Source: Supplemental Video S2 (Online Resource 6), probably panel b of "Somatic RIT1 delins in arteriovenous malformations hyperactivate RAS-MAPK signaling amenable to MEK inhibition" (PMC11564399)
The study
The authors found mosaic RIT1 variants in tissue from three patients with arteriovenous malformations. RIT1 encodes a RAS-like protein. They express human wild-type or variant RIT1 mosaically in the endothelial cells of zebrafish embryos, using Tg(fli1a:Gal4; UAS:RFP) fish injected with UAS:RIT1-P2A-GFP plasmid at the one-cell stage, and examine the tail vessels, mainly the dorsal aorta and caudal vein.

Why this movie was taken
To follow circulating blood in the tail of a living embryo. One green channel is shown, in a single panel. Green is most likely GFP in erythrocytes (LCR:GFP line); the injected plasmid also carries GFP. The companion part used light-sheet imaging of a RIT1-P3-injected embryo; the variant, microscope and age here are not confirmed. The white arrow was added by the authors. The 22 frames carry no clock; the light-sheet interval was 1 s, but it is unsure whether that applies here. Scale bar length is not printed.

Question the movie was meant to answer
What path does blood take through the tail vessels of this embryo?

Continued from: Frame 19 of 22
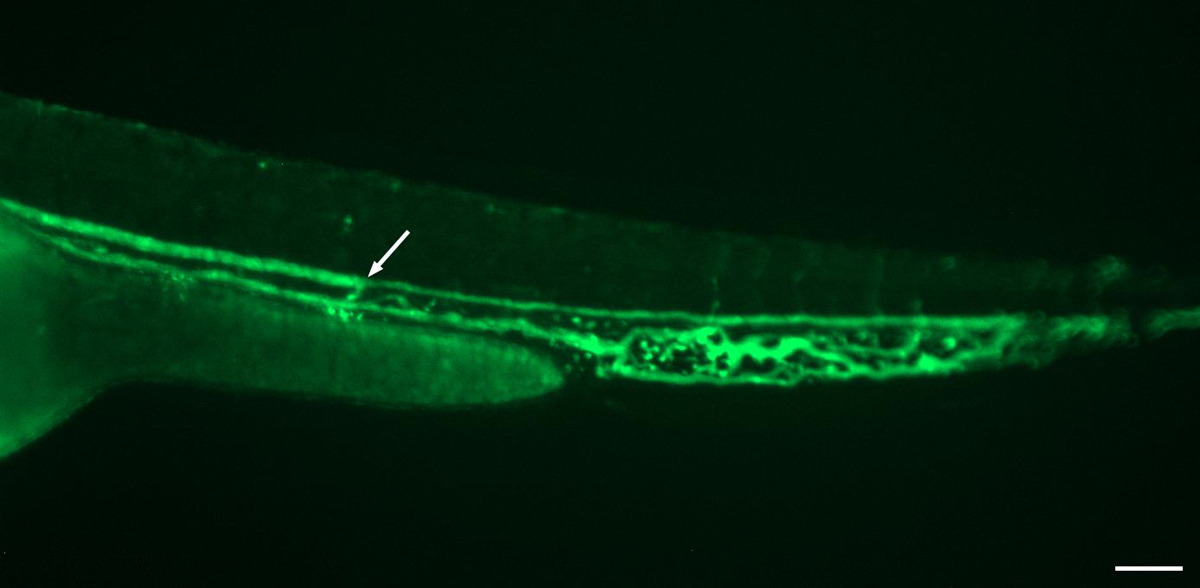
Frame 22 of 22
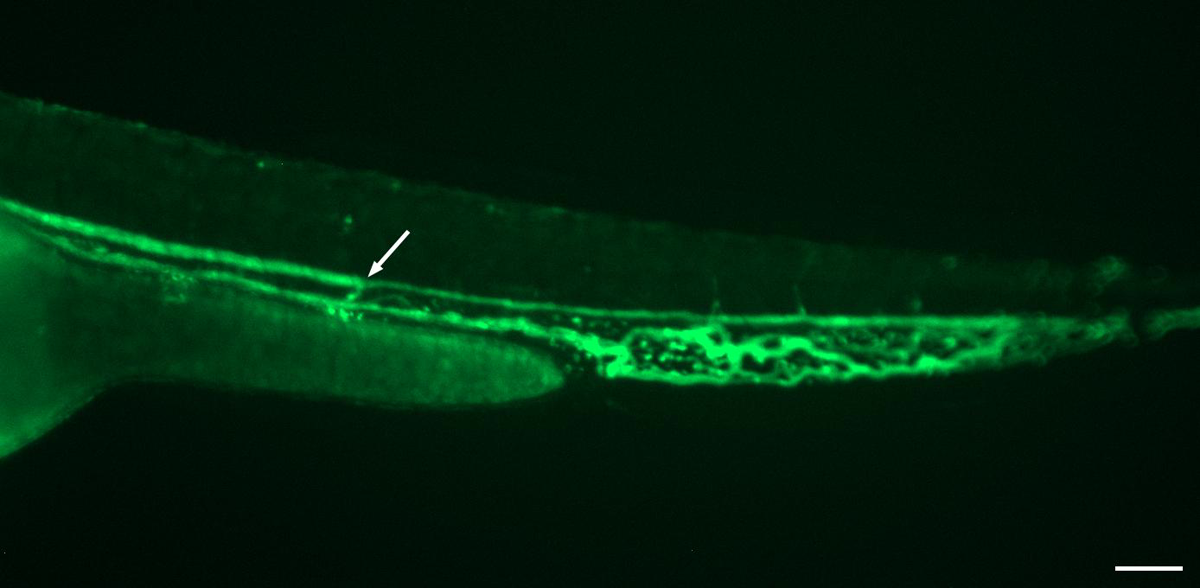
Blood cells now load another intersegmental vessel, the one just in front of the feeder described before, in separate small groups. As label clears from the feeder and its tailward neighbour, a streak stands at this front vessel's root on the aorta, shrinks to a stub, then lengthens again with faint signal near the dorsal edge. Repeated loading from the root makes it a probable second arterial feeder. Farther forward, label in the dorsal longitudinal vessel bends down into the top of another side vessel. Individual cells still cannot be followed.

In the plexus, the central route contracts toward a clump, refills broadly, then narrows to a continuous path into the ventral vein, while blood pools at the front where the plexus drains forward and the upright rear branch empties.

Throughout the movie, the bridge and the thinner but filled aorta beyond it persist. Label in the distal aorta changes from frame to frame at least as strongly as upstream, while resting spots hardly change, so the distal aorta carries moving blood, not a standing column. Blood probably takes two paths: a short cut from aorta to vein at the arrow, and the normal loop through the tail. Flow direction through the bridge, and whether RIT1 caused it, remain unproven here.

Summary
The heart sends blood tailward through the dorsal aorta. In zebrafish generally, most of it returns through the caudal plexus and vein, and a smaller share climbs arterial intersegmental vessels, crosses the dorsal longitudinal vessel and descends venous ones [PMC5747476]. Here the signal, most likely from GFP-labelled erythrocytes, shows which channels are filled. The frames carry no clock, so I give times as frame numbers; at the uncertain 1 s interval the movie would last about 21 s.

From frame 1 to 22, a short labelled bridge joins aorta and vein at the arrow, and the aorta beyond it is abruptly about a third narrower but stays filled. Plexus channels repeatedly gain and lose cells while the mesh keeps its layout: the central route shrinks to a clump in 9, is smooth in 12 and 14, spreads in 13 and 16, clumps in 20, floods in 21 and is a continuous path in 22. This fits cells redistributing through standing vessels rather than vessels remodelling. Intersegmental vessels above the plexus fill briefly and by turns throughout. Near its back, label appears in one vessel and then in its tailward neighbour in 6 to 7, 9 to 10 and 16 to 19, which fits an arterial vessel feeding a venous one. Some front plexus spots keep their sites in nearly every frame while others move, so lodged and passing cells are mixed.

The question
The movie answers this partly. Blood probably takes two paths: a short cut from aorta to vein at the arrow, and the normal longer loop through the distal aorta, plexus and vein, with a small intermittent share through intersegmental vessels. The bridge is visible in every frame, faintest in 12, when the aorta feeding it is also dim. The lasting calibre step supports a shunt. The shunt is partial, because label in the distal aorta changes between frames at least as much as upstream (about 15% against 9%), while resting spots change by 3 to 5%. This differs from the companion RIT1-P3 embryo, whose distal blood has largely settled. No cell can be followed across the bridge, so flow direction and the fraction diverted are unknown. With no matched control, and the RIT1 form unconfirmed, the movie cannot show that RIT1 caused it.

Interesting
1. Bright spots stay clustered just below the vein where the bridge meets it. They hold their places and their brightness to within about 1% while label in the vessels beside them varies by 5 to 10%, so they are not circulating. They could be stuck cells, autofluorescent cells, or endothelial cells expressing plasmid GFP, which would place mosaic RIT1 cells at the shunt. Their stillness is clear; their identity is a guess. Imaging endothelial RFP with a separate erythrocyte marker would separate these.

2. A thin labelled arch lies between aorta and vein just tailward of the bridge, brightest in frames 3, 5 and 21 and weak in 1, 8 and 22. Both its ends appear to meet the vein, and none reaches the aorta, so it is probably a venous side loop carrying occasional cells rather than a second shunt. A flat view cannot exclude a hidden link. Optical sections with angiography would show its ends.

3. A shunt might be expected to starve the intersegmental vessels beyond it, but this movie does not show that: moving label is seen most often in vessels above the back of the plexus, far beyond the bridge, and rarely in those just ahead of it. Depth of focus could bias this, so confidence is low. In normal 4-day larvae, red-cell entry varied greatly in time, while mean flux was nearly even from vessel to vessel [PMC5747476], so brief filling alone is not abnormal. High-speed cell counts on both sides of the bridge, in stage-matched controls and after laser closure of the bridge, would test this.

